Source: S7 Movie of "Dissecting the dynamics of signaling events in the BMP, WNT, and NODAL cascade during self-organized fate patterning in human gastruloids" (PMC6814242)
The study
The authors grow human embryonic stem cells (hESCs) on disc-shaped micropatterns, add BMP4 so that the colonies form different cell fates, and measure the activity of signaling pathways in space and time.

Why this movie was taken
It is the basic live recording of WNT signaling in the standard assay, with no inhibitor. The cells are ESI017 hESCs with GFP inserted at the endogenous β-catenin locus, treated with 50 ng/ml BMP4. β-catenin is stabilized by WNT signaling but also sits at cell-cell junctions, so membrane pixels were masked out (black) and only nonmembrane GFP is shown in greyscale; brighter grey is read as more WNT signaling. One colony, nominal diameter 800 µm, is shown in a single panel. Laser scanning confocal, 20X, 5 z-slices shown as a maximum projection, one frame per hour from 3 to 47 h after BMP4. No clock or scale bar is visible in the frames supplied.

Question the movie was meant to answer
How does the nonmembrane β-catenin signal vary across the colony, and does its level or distribution change over time after BMP4?

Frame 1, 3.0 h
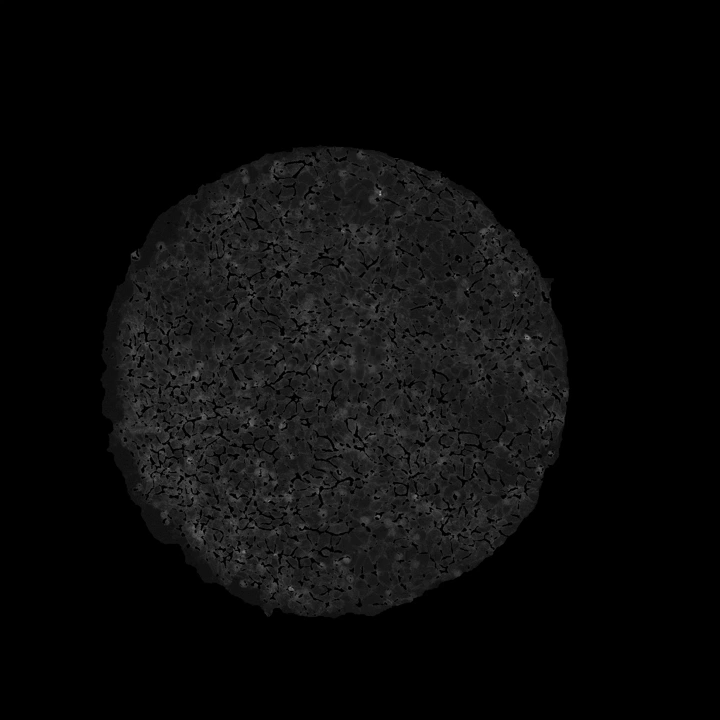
The colony is an epithelial sheet of pluripotent hESCs confined to an 800 µm disc, and each cell divides its β-catenin between two jobs. One pool ties E-cadherin to actin at junctions. The other is free in cytoplasm and nucleus, where the destruction complex (Axin, APC, GSK3, CK1) normally marks it for degradation; WNT binding to Frizzled/LRP blocks this, so β-catenin accumulates and drives TCF target genes. Because GFP sits on the endogenous protein, nonmembrane GFP reports that second pool, although imperfect masking leaves some junctional protein in the signal. From other work, cells first respond to BMP4 throughout the colony, the response becomes restricted to the edge by about 12 h (PMC6398983), and BMP induces NODAL through a WNT intermediate (PMC8789905), leading to primitive-streak-like mesendoderm inside an extraembryonic-like rim. The movie asks where and when the WNT step occurs.

At 3 h, the cells show little sign of a WNT response: nonmembrane β-catenin is low from centre to edge, with only patchy variation and no ring. Along one stretch of the margin the sheet does not reach the edge of its disc: a narrow strip there, roughly 2% of the disc, is bare and holds only a few rounded cells. Masked junctions outline closely packed cells elsewhere, as expected of an intact epithelium. A few scattered rounded, brighter cells are probably dividing or dying rather than signaling. Transcription and secretion of WNT would plausibly need more time.

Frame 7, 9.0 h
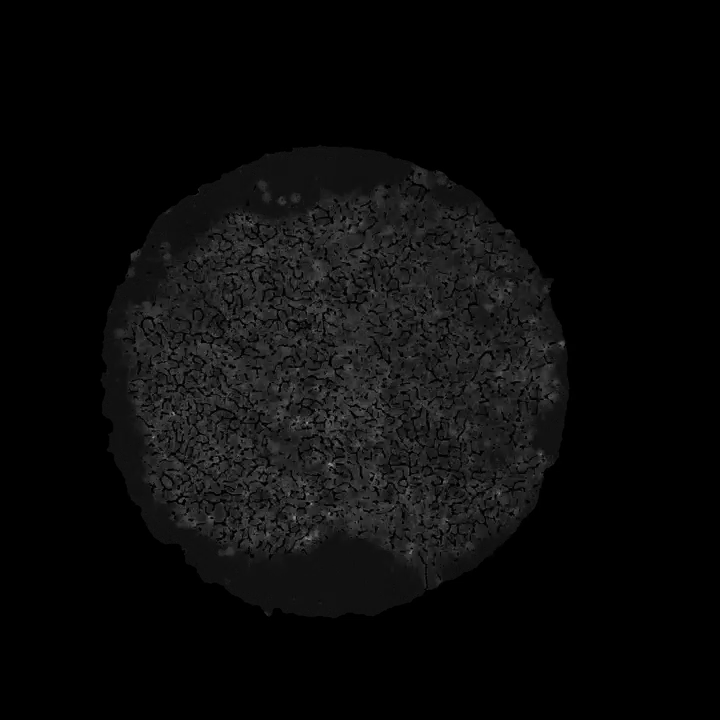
The epithelium has pulled in from the edge of its disc while its WNT state barely changes. The cell-free zone grows quickly along several stretches of the margin, from about 2% of the disc at 3 h to 16% at 7 h, peaks near 18% at 8 h and has stopped growing by 9 h. A few rounded cells are left stranded there, and a strand of cells still reaches the edge beside the largest gap.

The inward-moving front stays continuous, so cells probably retract as a connected sheet, with actomyosin tension carried through E-cadherin–catenin junctions overcoming matrix adhesion. Cell loss may contribute. The masked outlines become finer and closer, consistent with compaction.

Nonmembrane β-catenin rises at most slightly and broadly, with no sustained ring. Thicker, crowded cells could explain that in a maximum projection, so I see no clear WNT response by 9 h.

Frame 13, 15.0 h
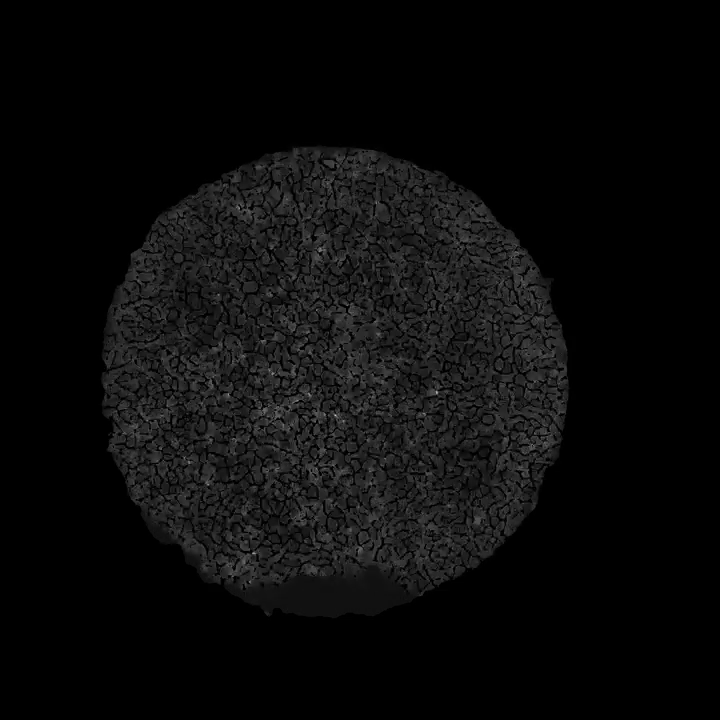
The epithelium reverses its retraction and spreads back over its disc, still without a clear WNT response. The sheet changes little until about 10-11 h, then advances faster, and the bare area falls from about 17% of the disc at 9 h to 2-3% at 15 h: cells refill the side margins by about 13 h and the opposite gap by 15 h, while the deepest bay narrows but stays open. The matrix therefore remained adhesive. Refilling alone does not tell whether the earlier retreat was contraction or cell loss, because spreading and division could restore the area after either.

The front again moves as a connected sheet, and masked junctions become fuller polygons around broader cell outlines. Cells are probably relaxing cortical tension, flattening and extending onto free matrix, with division adding area; the frames cannot separate these contributions.

Nonmembrane β-catenin stays low and patchy, with bright spots that come and go. By 14–15 h, cells along part of one lateral margin look slightly brighter than those just inside. This could be an early edge response, but it is too faint and incomplete to call one, and changing cell thickness could also produce it.

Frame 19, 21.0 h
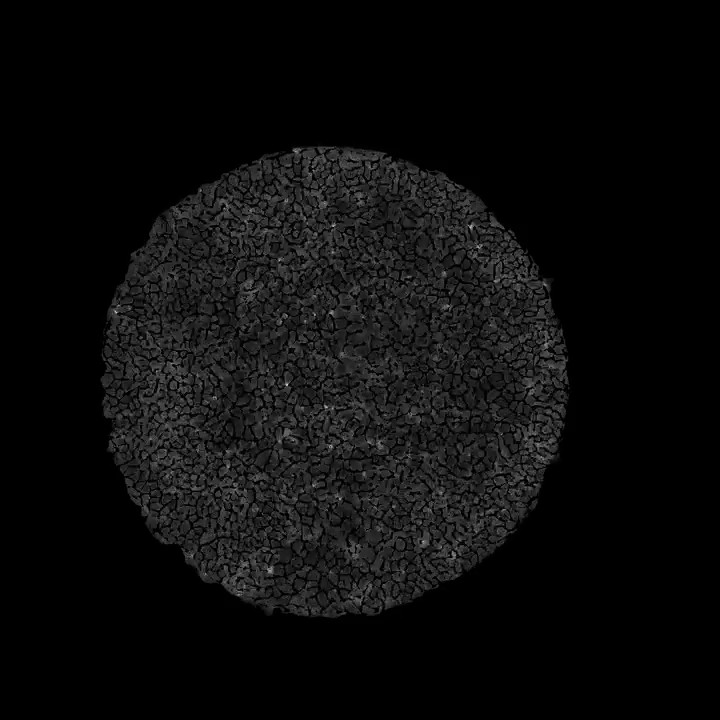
The sheet finishes re-covering its disc, and a faint edge-biased rise in nonmembrane β-catenin begins to persist. Cells cross most of the last bay by 16 h and close it by about 17 h, the front gaining roughly 30-40 µm per hour at the end, so the adhesive matrix is fully usable again. The cells that settle there become broad polygons, as expected of cells spreading onto free area.

Along both lateral margins, a band several cells deep stays slightly brighter than the tissue just inside from about 18-19 h, which extends the weak edge hint at 15 h. BMP-induced WNT ligand, acting near the edge where BMP sensing is strongest, would plausibly do this. The edge bias alone is not specific, though: in the same study a colony with its BMP receptors blocked also becomes slightly brighter near its edge after re-covering its disc. The ring is incomplete: the broad cells in the refilled bay remain dim, and the centre keeps patchy intermediate signal. Because the brighter flanks also hold smaller, more crowded cells, tissue thickness or unmasked junctional protein could contribute, so I call this a possible, still unproven WNT onset.

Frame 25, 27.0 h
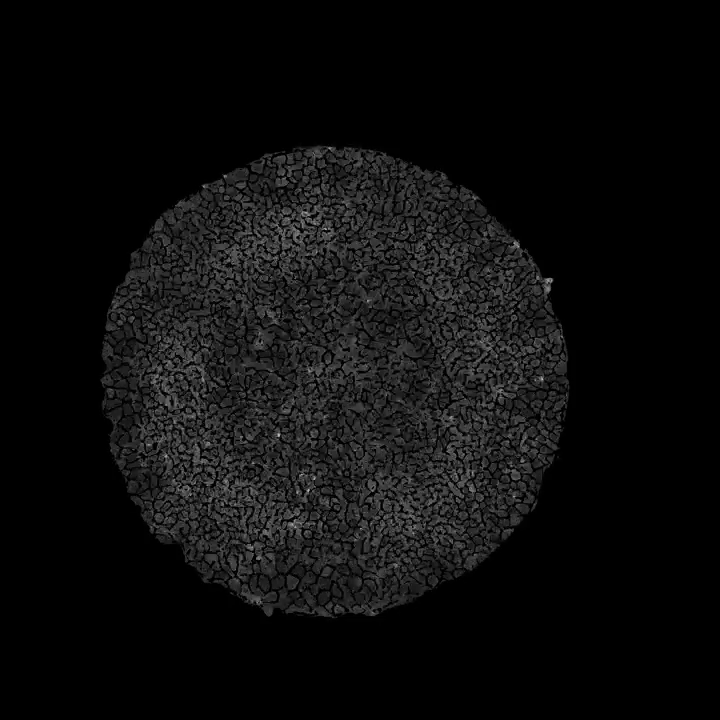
Cells in an annulus set in from the edge now raise nonmembrane β-catenin, the first pattern I would call a likely WNT response, although still modest. Between 21 and 27 h, annulus signal above the cell-free background rises by about 60%, and its peak shifts from about 50 to 130 µm from the edge. The left rim dims from about 24 h, and on the right the elevated signal reaches a formerly dim zone of broad cells, mostly between 25 and 27 h. An upper arc joins by 25-26 h, leaving the ring nearly continuous but weakest near the refilled bay. The centre stays lower and patchy.

This fits WNT production spreading inward through ligand relay or BMP-NODAL feedback, while marginal cells lose responsiveness. Cell transport is a less likely explanation: in another colony of this study with sparsely labelled nuclei, cells mostly drifted only some tens of µm over ten or more hours, inward and outward, whereas the peak here shifts about 80 µm in roughly five hours.

The rim cells are now broad polygons, consistent with BMP-high cells adopting a flat, extraembryonic-like fate, whereas the annulus holds small, crowded cells. Crowding and thickness therefore still confound brightness, but the ring's persistence and inward shift strengthen the WNT reading.

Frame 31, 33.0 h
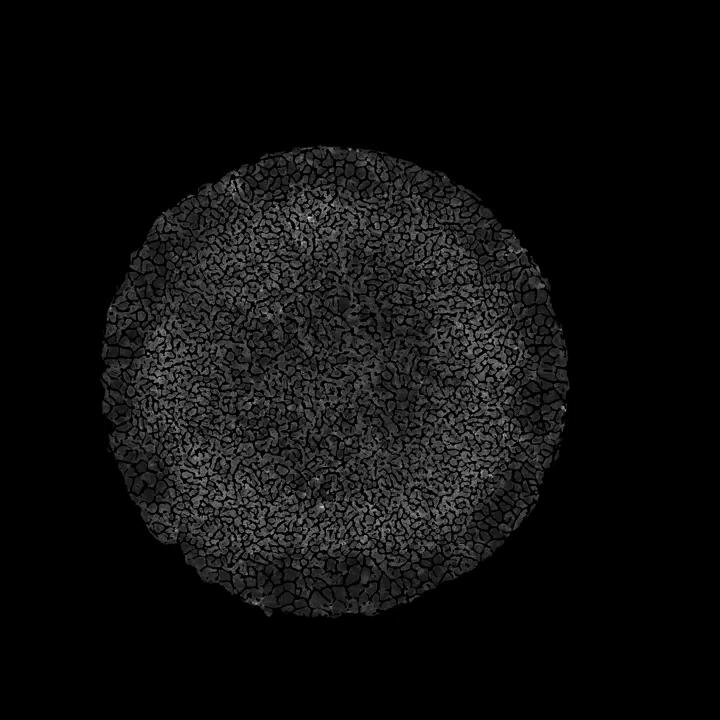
Cells in the annulus consolidate their probable WNT response into a nearly closed ring with two different borders, and their signal above background rises by about another fifth. Centreward of the refilled bay, the weak point at 27 h, cells raise nonmembrane β-catenin gradually and close the gap by about 30-33 h. The broad cells of the bay itself do not join: they stay dim as part of the rim, so the ring's outer border lies about 100 µm from the edge there, against about 60-85 µm elsewhere.

On the outer side, rim cells dim and broaden further, most clearly along the right flank from about 29-31 h, so the ring now ends abruptly where small cells meet large polygons. That suggests a fate boundary: flat, probably extraembryonic-like cells keep little free β-catenin, perhaps through lost WNT responsiveness, although their thinness also lowers the projected signal.

On the inner side, signal fades gradually, as a spreading ligand or staggered response would predict. Tissue centreward of the ring rises as well, but by 33 h much of the apparent shrinkage of the dim core comes from the last, crisper frame, so continued inward spread is tentative. Masked junctions still outline annulus cells, so I see no clear epithelial breakdown.

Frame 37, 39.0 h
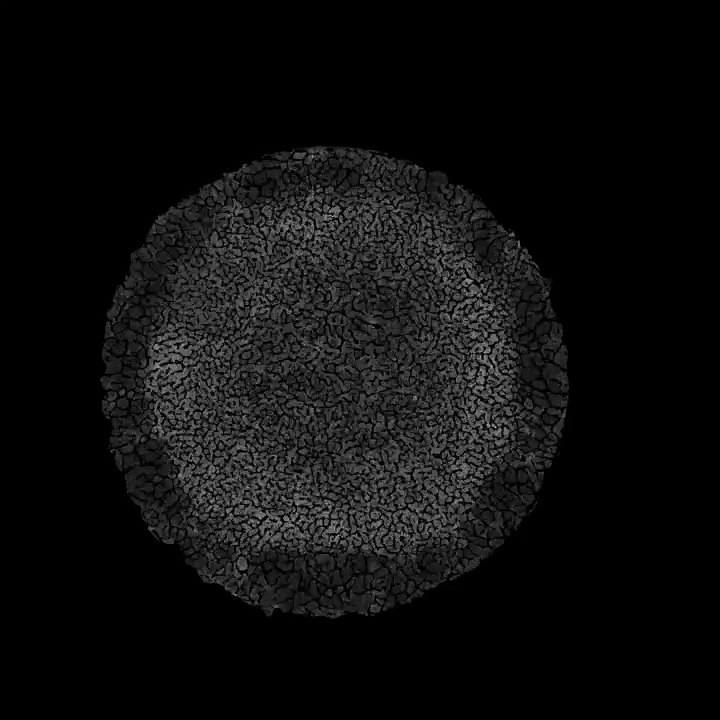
Rim and annulus cells separate more sharply into two domains, while the probable WNT response extends only a little farther inward. On the outer side, more cells join the dim rim: along the lower left flank it broadens inward, most clearly after about 36 h, and large polygons now directly abut small, crowded cells with higher nonmembrane β-catenin. Rim signal above background falls by about a fifth. The outer cells could be losing free β-catenin as they adopt their probable extraembryonic-like fate, or spreading as the crowded annulus draws inward. Differential adhesion or tension could sharpen such a border, but I cannot follow individual cells to show it.

Annulus cells stay brightest just inside this border, most strongly on the two lateral flanks and above the refilled bay, and gain only about 5%. On their inner side, about 200-260 µm from the edge, cells rise by nearly 10%, clearest on the left flank and toward the bay and absent at the top. The innermost core remains broad and dim and even slips slightly, so the response has not reached it; its hour-to-hour flicker follows alternating frame sharpness. Much of the ring's clearer definition therefore comes from outer dimming. Masked outlines still surround annulus cells, giving no clear sign of wholesale junction loss, though a projection could hide cells leaving the epithelium.

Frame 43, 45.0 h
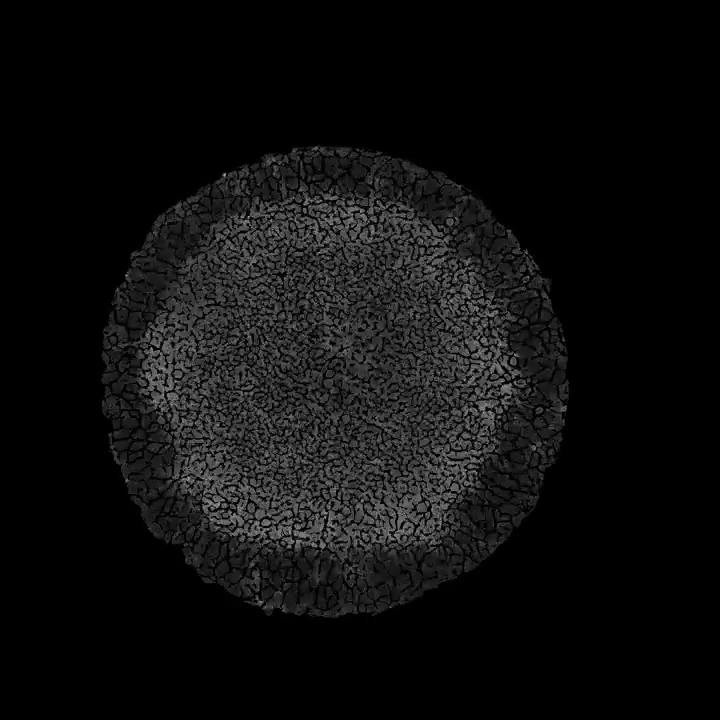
The colony completes its two-domain layout: rim cells now form an almost continuous belt of low free β-catenin around the WNT-responding tissue. At the top and upper flanks, where the border was ragged at 39 h, dim broad cells join up, and on the lower right the dim domain advances inward gradually from about 41 h. On the left flank, however, annulus cells keep their place or bulge slightly outward, so the border is not simply contracting. Some rim cells look stretched radially, perhaps pulled between the matrix-anchored edge and the crowded tissue inside.

Annulus cells remain brightest just inside the border and continue a slow rise, about 6% above background over these six hours. Cells on the inner flank, 200-260 µm from the edge, rise faster, by about 10-15%, mostly by 43 h, so the gradient toward the core becomes shallower; the core itself begins to brighten only by 45 h. That fits slow inward spread of WNT signaling, although cells there also look smaller and more crowded, which would raise the projected signal too. Some outer annulus cells now show rounder, more open outlines, possibly early mesendodermal remodeling, yet masked junctions persist, so I still see no wholesale epithelial breakdown.

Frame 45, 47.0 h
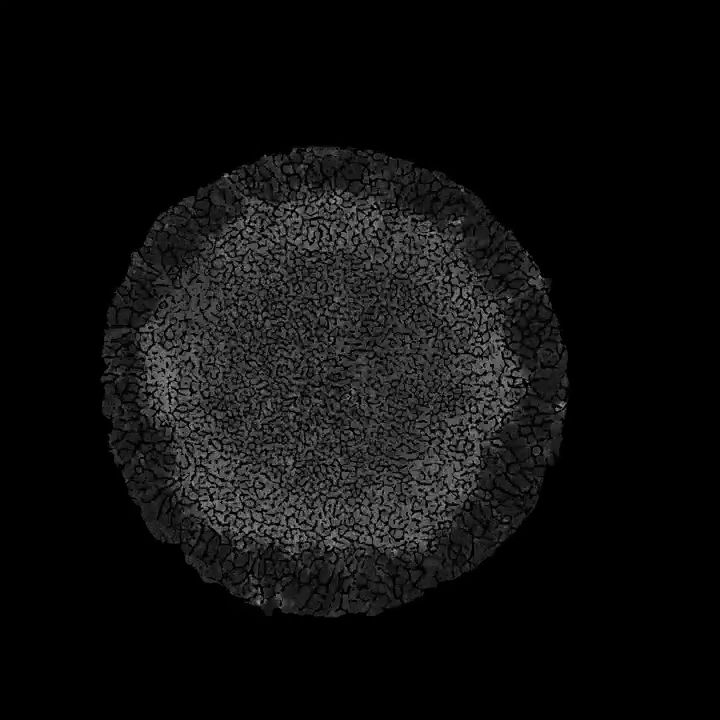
Over these last two hours the colony largely holds its two-domain state: annulus cells keep the highest nonmembrane β-catenin just inside the border, with at most a slight further rise, while rim cells form a dim, broad-celled belt. The border on the left flank stays where it was, so the outward bulge of annulus cells there persists. The change is in the core: its cells keep gaining nonmembrane β-catenin, by roughly a tenth above background in two hours, while the inner flank holds steady, so the centre is now nearly level with the inner flank. This supports late inward spread of the probable WNT response, although core cells also look smaller and more crowded than before, and thickness could account for part of it.

On the lower right, patches of annulus cells several rows in from the border still show wider areas with fewer masked junctions at 46 and 47 h. Cells there may be loosening cadherin contacts during primitive-streak-like remodeling, but such patches change from frame to frame and incomplete masking could look identical. Most annulus cells remain outlined, so a full epithelial-to-mesenchymal transition is not shown.

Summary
BMP4 turns a uniform hESC epithelium into concentric domains. From other work, BMP signaling becomes restricted to the colony edge by about 12 h (PMC6398983) and acts on NODAL through WNT (PMC8789905). WNT ligands block β-catenin degradation, so free β-catenin accumulates beside the junctional pool.

At 3 h, cells keep nonmembrane β-catenin low and patchy. The sheet retracts from parts of its margin, leaving about 18% of the disc bare at 8 h, then spreads back from about 10-11 h and closes its last bay by 17 h. A faint edge-biased rise persists from 18-19 h. By 27 h, the elevated signal lies in an annulus peaking about 130 µm from the edge, which nearly closes by 30-33 h. Rim cells meanwhile dim and broaden, forming an almost continuous belt by 45 h around small, crowded annulus cells. The annulus keeps rising slowly, and signal extends inward from it, reaching the core at 45-47 h. This is consistent with an extraembryonic-like rim enclosing a WNT-responding, prospective mesendoderm region, but no fate marker is shown. Most annulus junctions remain outlined at 47 h, so a full epithelial-to-mesenchymal transition is not demonstrated.

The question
Both level and distribution change. Nonmembrane β-catenin is low without a ring at 3 h and still nearly so at 15 h. Annulus signal above the cell-free background roughly doubles between 21 and 47 h, fast until about 33 h and slowly after. The peak shifts from about 50 to 130 µm from the edge between 22 and 27 h and then stays there. After 33 h the spread shows as a rise on the inner side (200-260 µm from the edge), then in the core, so the profile fills in toward the centre rather than settling into a fixed gradient; rim signal falls throughout. Other BMP4-treated colonies in this study likewise develop a dim rim and fill in toward the centre.

The movie answers the spatial question clearly but does not show how much of the brightness is WNT. In the study's comparison colonies, blocking BMP receptors from the start gives no dim broad rim and no annulus set in from the edge, only slight edge brightening. Blocking WNT secretion from 15 h leaves the dim rim and a general interior rise but flattens the annulus peak by about 40 h. The peak is therefore probably WNT-dependent, while some of the general rise may reflect crowding, thickness or incomplete junction masking. These are single colonies.

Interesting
1. The epithelium retracts, then re-covers its disc. A colony with BMP receptors blocked does so too, even more extensively, so this need not be a BMP response. Actomyosin contraction is probable, with cell loss and later division possibly contributing. I am confident of the movement, not its cause. Live myosin and nuclear markers and a brief ROCK inhibition would test this.

2. Annulus and rim cells meet at a sharp border, whereas signal declines gradually toward the core. Rim cells may lose WNT responsiveness or sort by adhesion or tension; dissociated gastruloid cells do segregate by type (PMC7728446). I am fairly sure of the border and unsure of the mechanism. Lineage tracing, a TCF reporter with nuclear normalization, fate markers (GATA3, TBXT) and laser ablation at the border would separate these.

3. Cells that refill the last bay become rim, and the ring forms deeper there, its border about 100-110 µm from the edge against about 60-100 µm elsewhere. Recent spreading or low density might favour the flat rim fate or sensitize cells to BMP. Confidence is low, since this is one region in one colony and thickness could mimic dimness. Making gaps or varying seeding density, then recording BMP and TCF reporters in replicate colonies, would test this.

